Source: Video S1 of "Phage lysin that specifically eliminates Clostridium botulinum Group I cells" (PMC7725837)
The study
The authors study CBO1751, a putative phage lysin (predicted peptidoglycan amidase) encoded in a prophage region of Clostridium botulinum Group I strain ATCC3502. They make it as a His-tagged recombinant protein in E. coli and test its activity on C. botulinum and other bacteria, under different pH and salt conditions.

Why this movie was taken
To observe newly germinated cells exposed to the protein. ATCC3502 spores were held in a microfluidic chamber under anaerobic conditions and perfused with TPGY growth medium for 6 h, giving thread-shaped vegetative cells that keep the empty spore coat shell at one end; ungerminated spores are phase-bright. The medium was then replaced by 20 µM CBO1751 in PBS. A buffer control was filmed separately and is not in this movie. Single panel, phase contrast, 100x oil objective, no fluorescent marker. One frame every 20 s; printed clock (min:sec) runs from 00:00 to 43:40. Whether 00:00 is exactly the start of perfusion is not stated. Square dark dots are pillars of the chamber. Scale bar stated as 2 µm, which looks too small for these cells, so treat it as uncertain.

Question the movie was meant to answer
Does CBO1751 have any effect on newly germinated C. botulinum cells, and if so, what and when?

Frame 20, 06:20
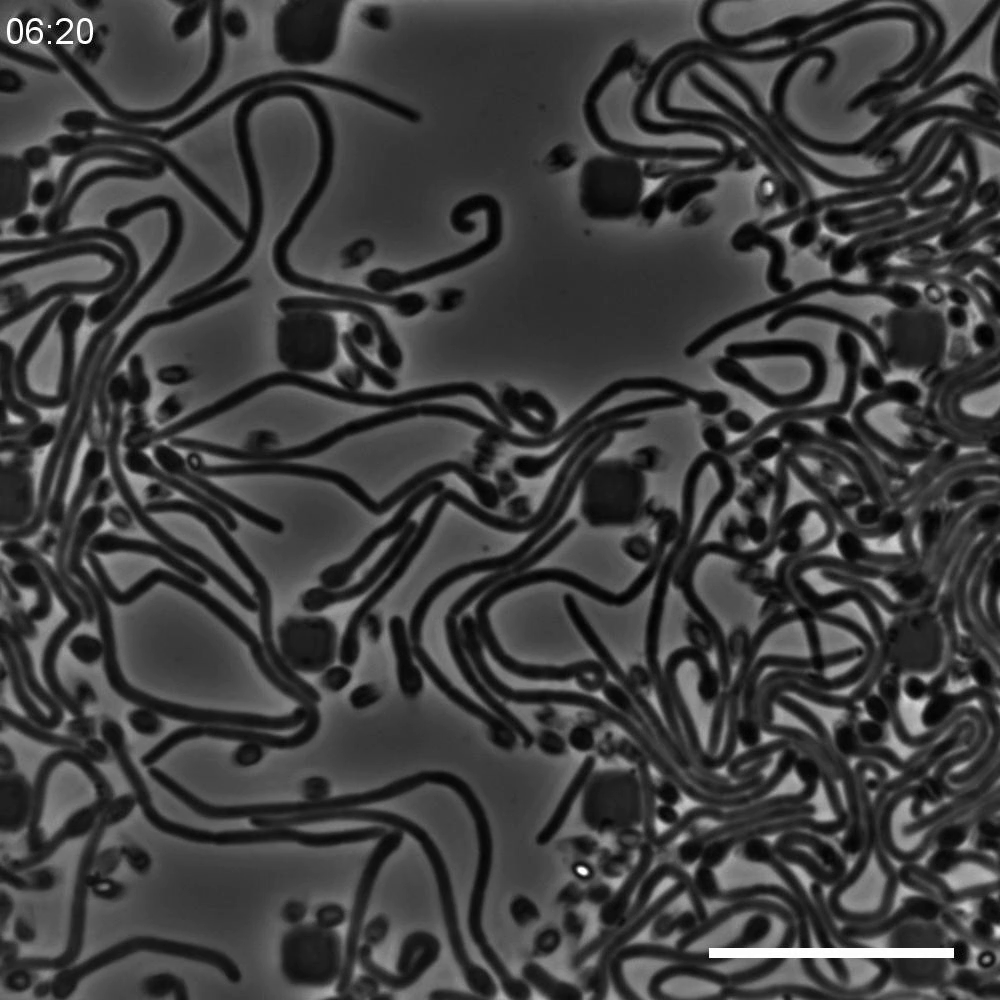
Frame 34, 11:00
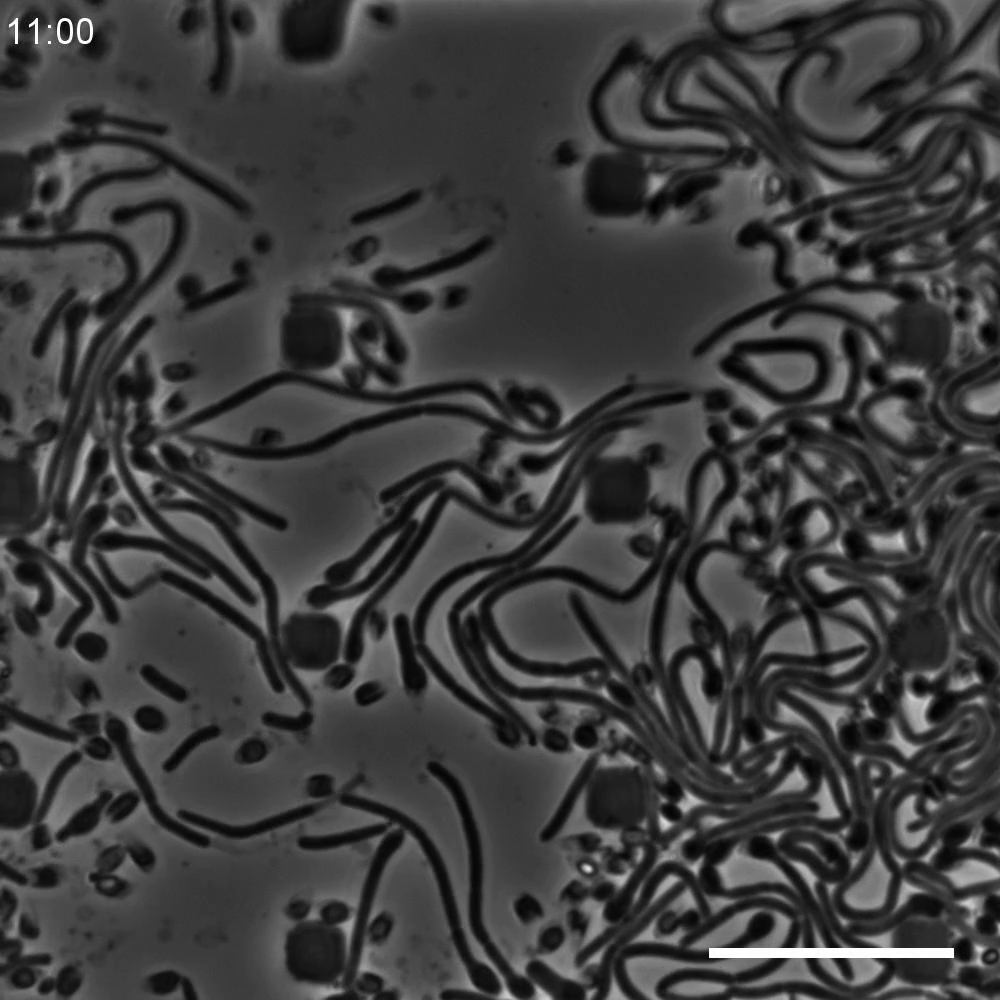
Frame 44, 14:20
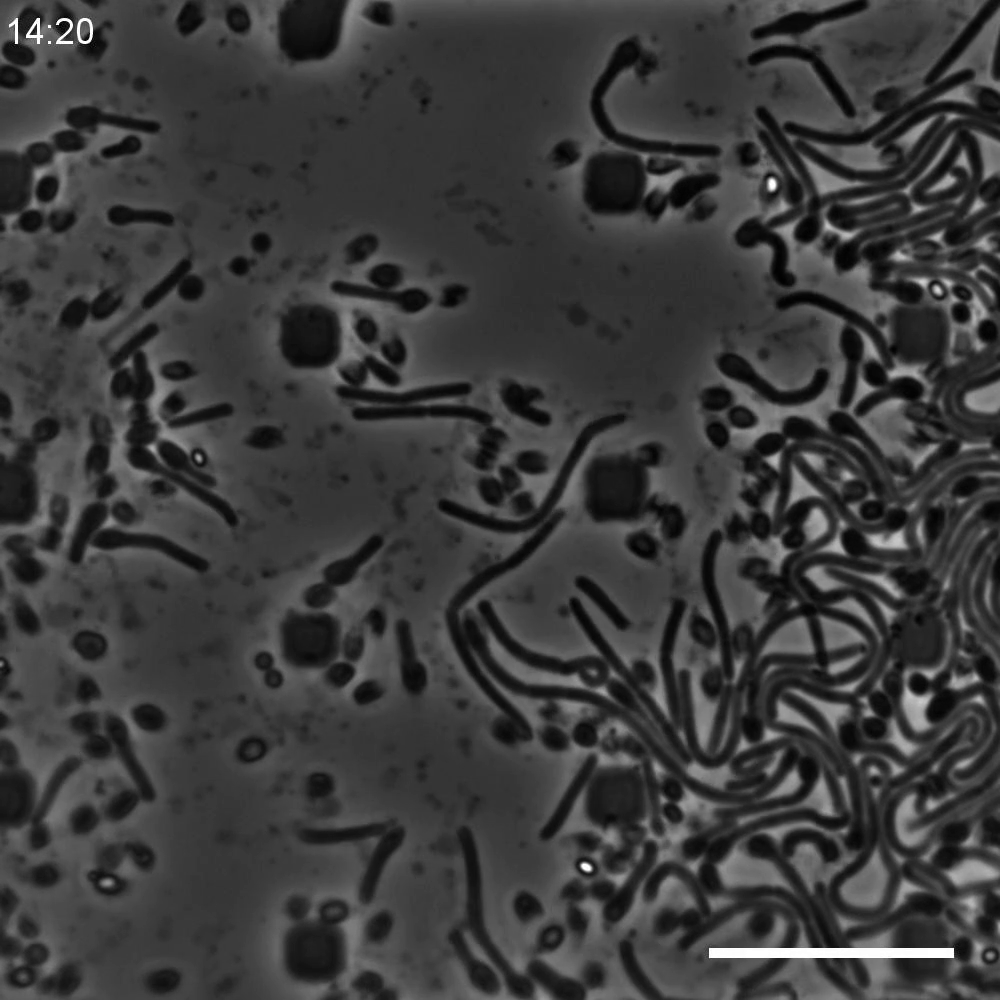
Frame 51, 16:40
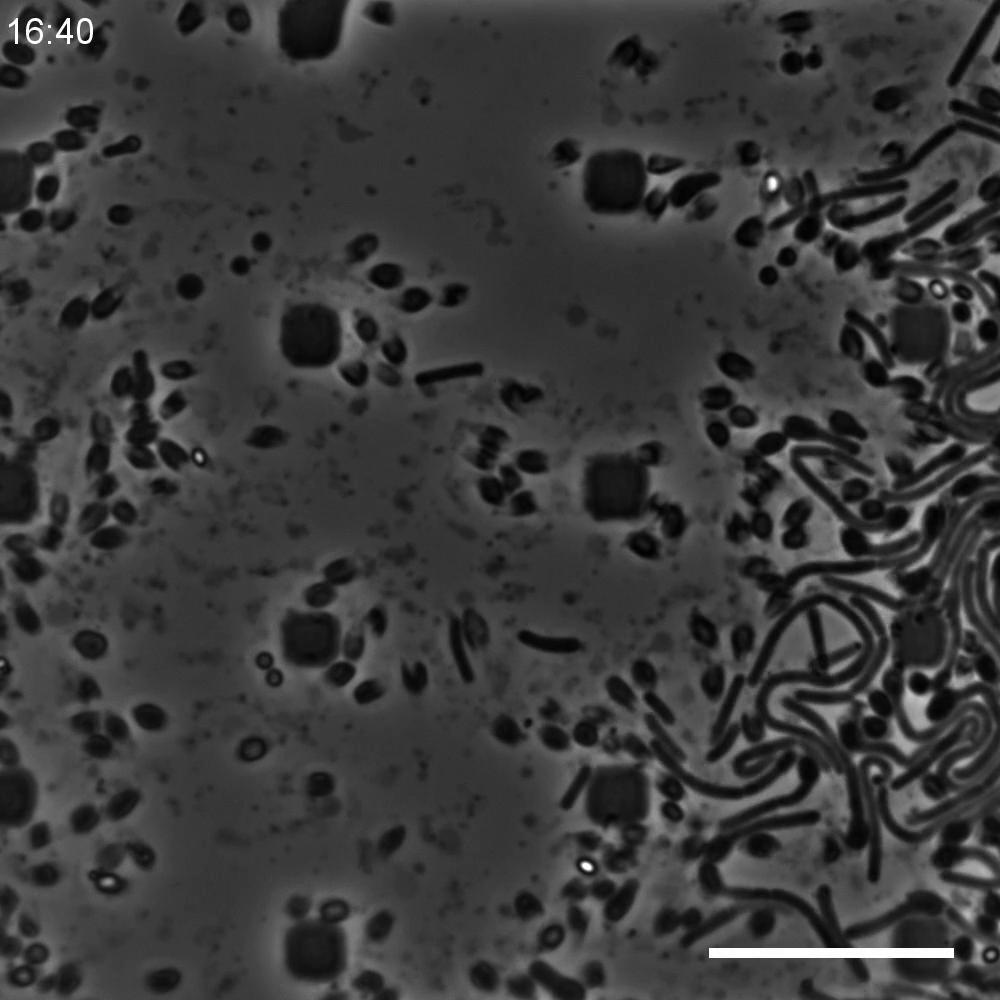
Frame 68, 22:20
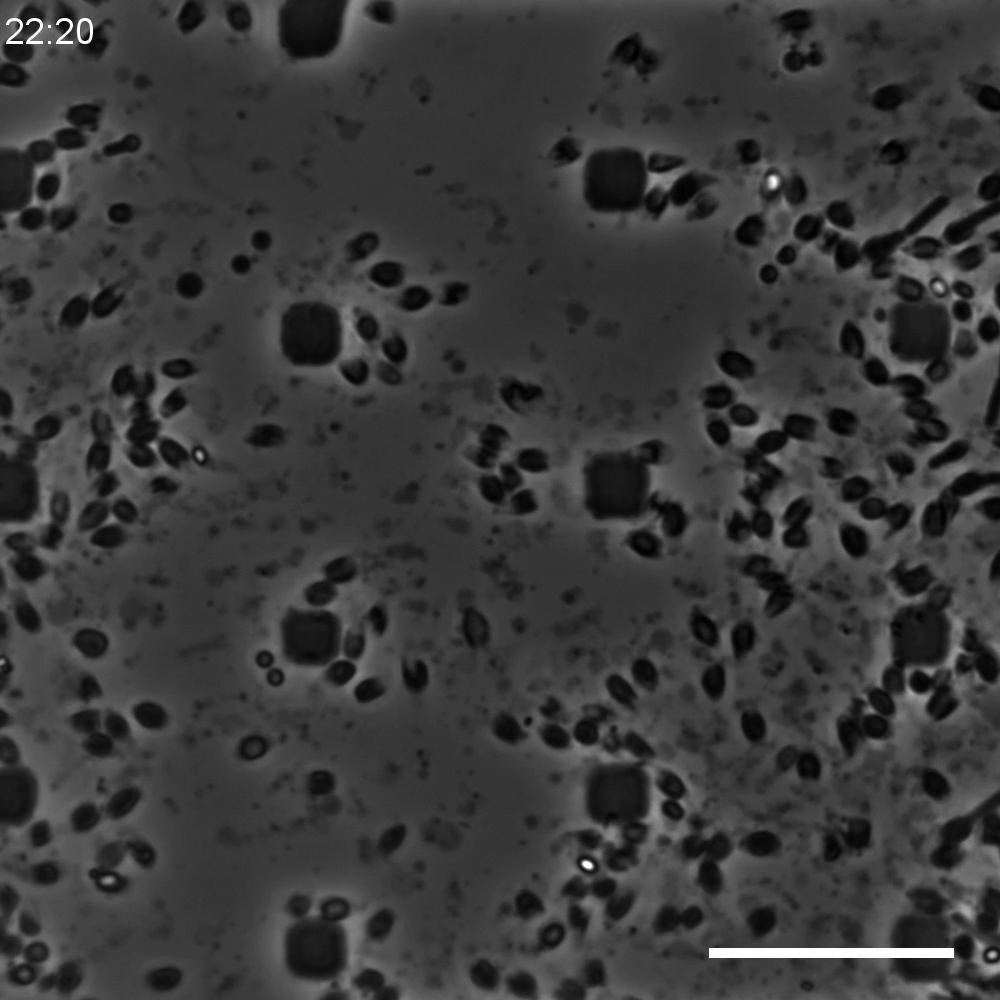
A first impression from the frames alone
Lysis crosses the field as a slow front, far slower than free protein diffusion should allow. Seen: half of the loss comes near 11:20 in the leftmost quarter and near 17:10 in the rightmost, so the front is delayed by about six minutes over one field. Established: a soluble protein in water diffuses tens of micrometres in seconds to about a minute. Inference: if the threads are roughly 1 µm wide, the field is only tens of micrometres across, and simple diffusion is too quick to explain the delay. Lysin may be captured by the first walls it meets, so the front advances as those binding sites saturate or are released by lysis. An alternative is that each lysed cell releases autolysins that promote lysis of its neighbours. Staggered medium exchange fits less well, because at least one isolated thread had already stopped lengthening at 00:00.

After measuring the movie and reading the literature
Lysin clears clostridial threads as slow left-to-right front
In one movie of Clostridium botulinum cells exposed to a cell-bursting phage enzyme, destruction sweeps from left to right and takes about six minutes to cross a field that free protein should cross in about a minute, for reasons the movie cannot settle.

The test that would settle the cause, a tracer or reversed flow, does not exist for this movie, and the one indirect test available went against the simplest form of wall capture. What follows concerns one field.

The order of lysis is real. After pillar-based drift removal and segmentation, half the thread area is lost at 11.6, 12.7, 14.8 and 17.5 min in successive quarters, a delay of 5.9 min (95% CI 5.0-7.0). In 19 of 19 tile rows with data at both ends, the right is later than the left. The start of loss moves as well, from 8.3 to 13.7 min, so this is not merely a longer tail in the mats. Vertical position hardly matters, and the trend holds in all three density thirds. The front is broad and uneven: two of seven steps between successive eighths run backwards, and the trend is weak within the left half.

The printed scale is wrong by about tenfold; husk size suggests a field of 80-100 µm (using a relative's exosporium) and a front near 10 µm/min. Unhindered diffusion would take about a minute, so free diffusion alone does not set the pace. That is arithmetic with an assumed diffusion constant.

The simplest reading is that the effective dose reaches the left first, by slow delivery through a packed perfusion chamber or by capture on walls. For capture, a little extra delay goes with upstream wall load and local density, but upstream load is almost the same variable as position. Against it, threads facing the open upper lane keep the delay: 18 of 18 far-side tiles are later than the near-side median, though protein in open liquid should equalise within seconds. Flow direction is not established: loose rods drift rightward in 22 of 31 moves, debris shows no consistent direction.

No quarter grew in seven minutes. This extends the first reader's point that the medium had changed everywhere, but says nothing firm about the protein's arrival, nor why growth stopped.

A relay of autolysins is less likely: residual clustering spans about one compartment. A gradient in cell sensitivity or confinement remains open, since suspension lysis depends strongly on cell state and weakly on dose, so a modest dose gradient could also give the whole delay.

The paper reports 12 and 25 min and prints panels in which the left clears first, without comment. Its buffer control image could not be opened. Binding-retarded fronts and cells as sinks are known for other agents. This is a sound single-field observation with an open, quite possibly technical, cause.

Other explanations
Gradient in cell sensitivity or confinement (ceiling height, packing), ~18%. For: cell state matters greatly (frozen cells half-lysed ~4 min, fresh ~19 min at 5 µM); the upper right mat drifts out of focus separately. Against: ridge scale of threads nearly uniform in x (4.1-4.6 px), though lowest in the rightmost eighth (4.11); trend persists within 3 of 3 density thirds. Sensitivity itself untested.
Autolysin or neighbour relay, ~9%. For: residual loss times cluster at short range (Moran I 0.34 under 75 px, 0.16 at 75-125 px, 0.05 at 125-175 px), and segments go one after another along threads. Against: clustering is gone beyond 175 px, about one compartment, so shared compartments explain it; loss starts at several separated left-side sites; delay persists round an open lane. Not directly tested.
Independent random lysis in a well-mixed bath, <3%: explains the scatter within a column and the sigmoid suspension curve, not the shifted onset.
Artefact (drift, focus, segmentation in mats), ~2%: late threads are visible by eye on the right at 17-20 min while the left is empty.

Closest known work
Nearest opened: PMC4839563 (passages): tobramycin bound by alginate enters a biofilm-like bead with retardation and a front in the diffusion model. Same: binding slows an agent and gives a front. Differs: small antibiotic, polymer matrix, front modelled, no lysis.
PMC6298785 (passages): E. coli cells take up so much LL37 that others survive. Same: cells as sinks. Differs: peptide, Gram-negative, no spatial front in passages read.
PMC12467774 (passages): review of peptide sequestration by dead cells and matrix; its references include a 2020 report that a peripheral layer of dead cells protects biofilms from antimicrobial peptides (not found by search; not read).
PMC5812242 (abstract only): GFP-labelled endolysin CTP1L labels Clostridium cells; no front. PMC5501595 (abstract only): fibrinolysis fronts in clots.
Left as new: a measured, ordered endolysin lysis front over one perfused field of clostridial threads, without its cause. Ten searches of the open-access part found no other.

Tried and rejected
Whole-image phase correlation for drift: pillars did not stay fixed. Debris displacement as flow gauge: inconsistent between frames (mean dx positive in 21 of 32), mean dx +1.3, dy -3.0 px, negative in the rightmost quarter; does not support a clear rightward flow. Rod tracking: syntax error first, rerun gives a weak rightward bias with possible mismatches. Hook versus curl beside the gap: 13.7 versus 11.3 min, few cells, replaced by 60 lane-facing tiles. The 'lane' includes most connected background, and 4 of 11 tiles at x 350-520 are later than the 14.0 min median of the far side, so that test is suggestive, not decisive. Local density at 100 px: no effect. Growth as a test of medium exchange: no growth anywhere, so no left-right contrast. Not done: order of loss within single threads; reversed flow, tracer, dose and density series (no data).

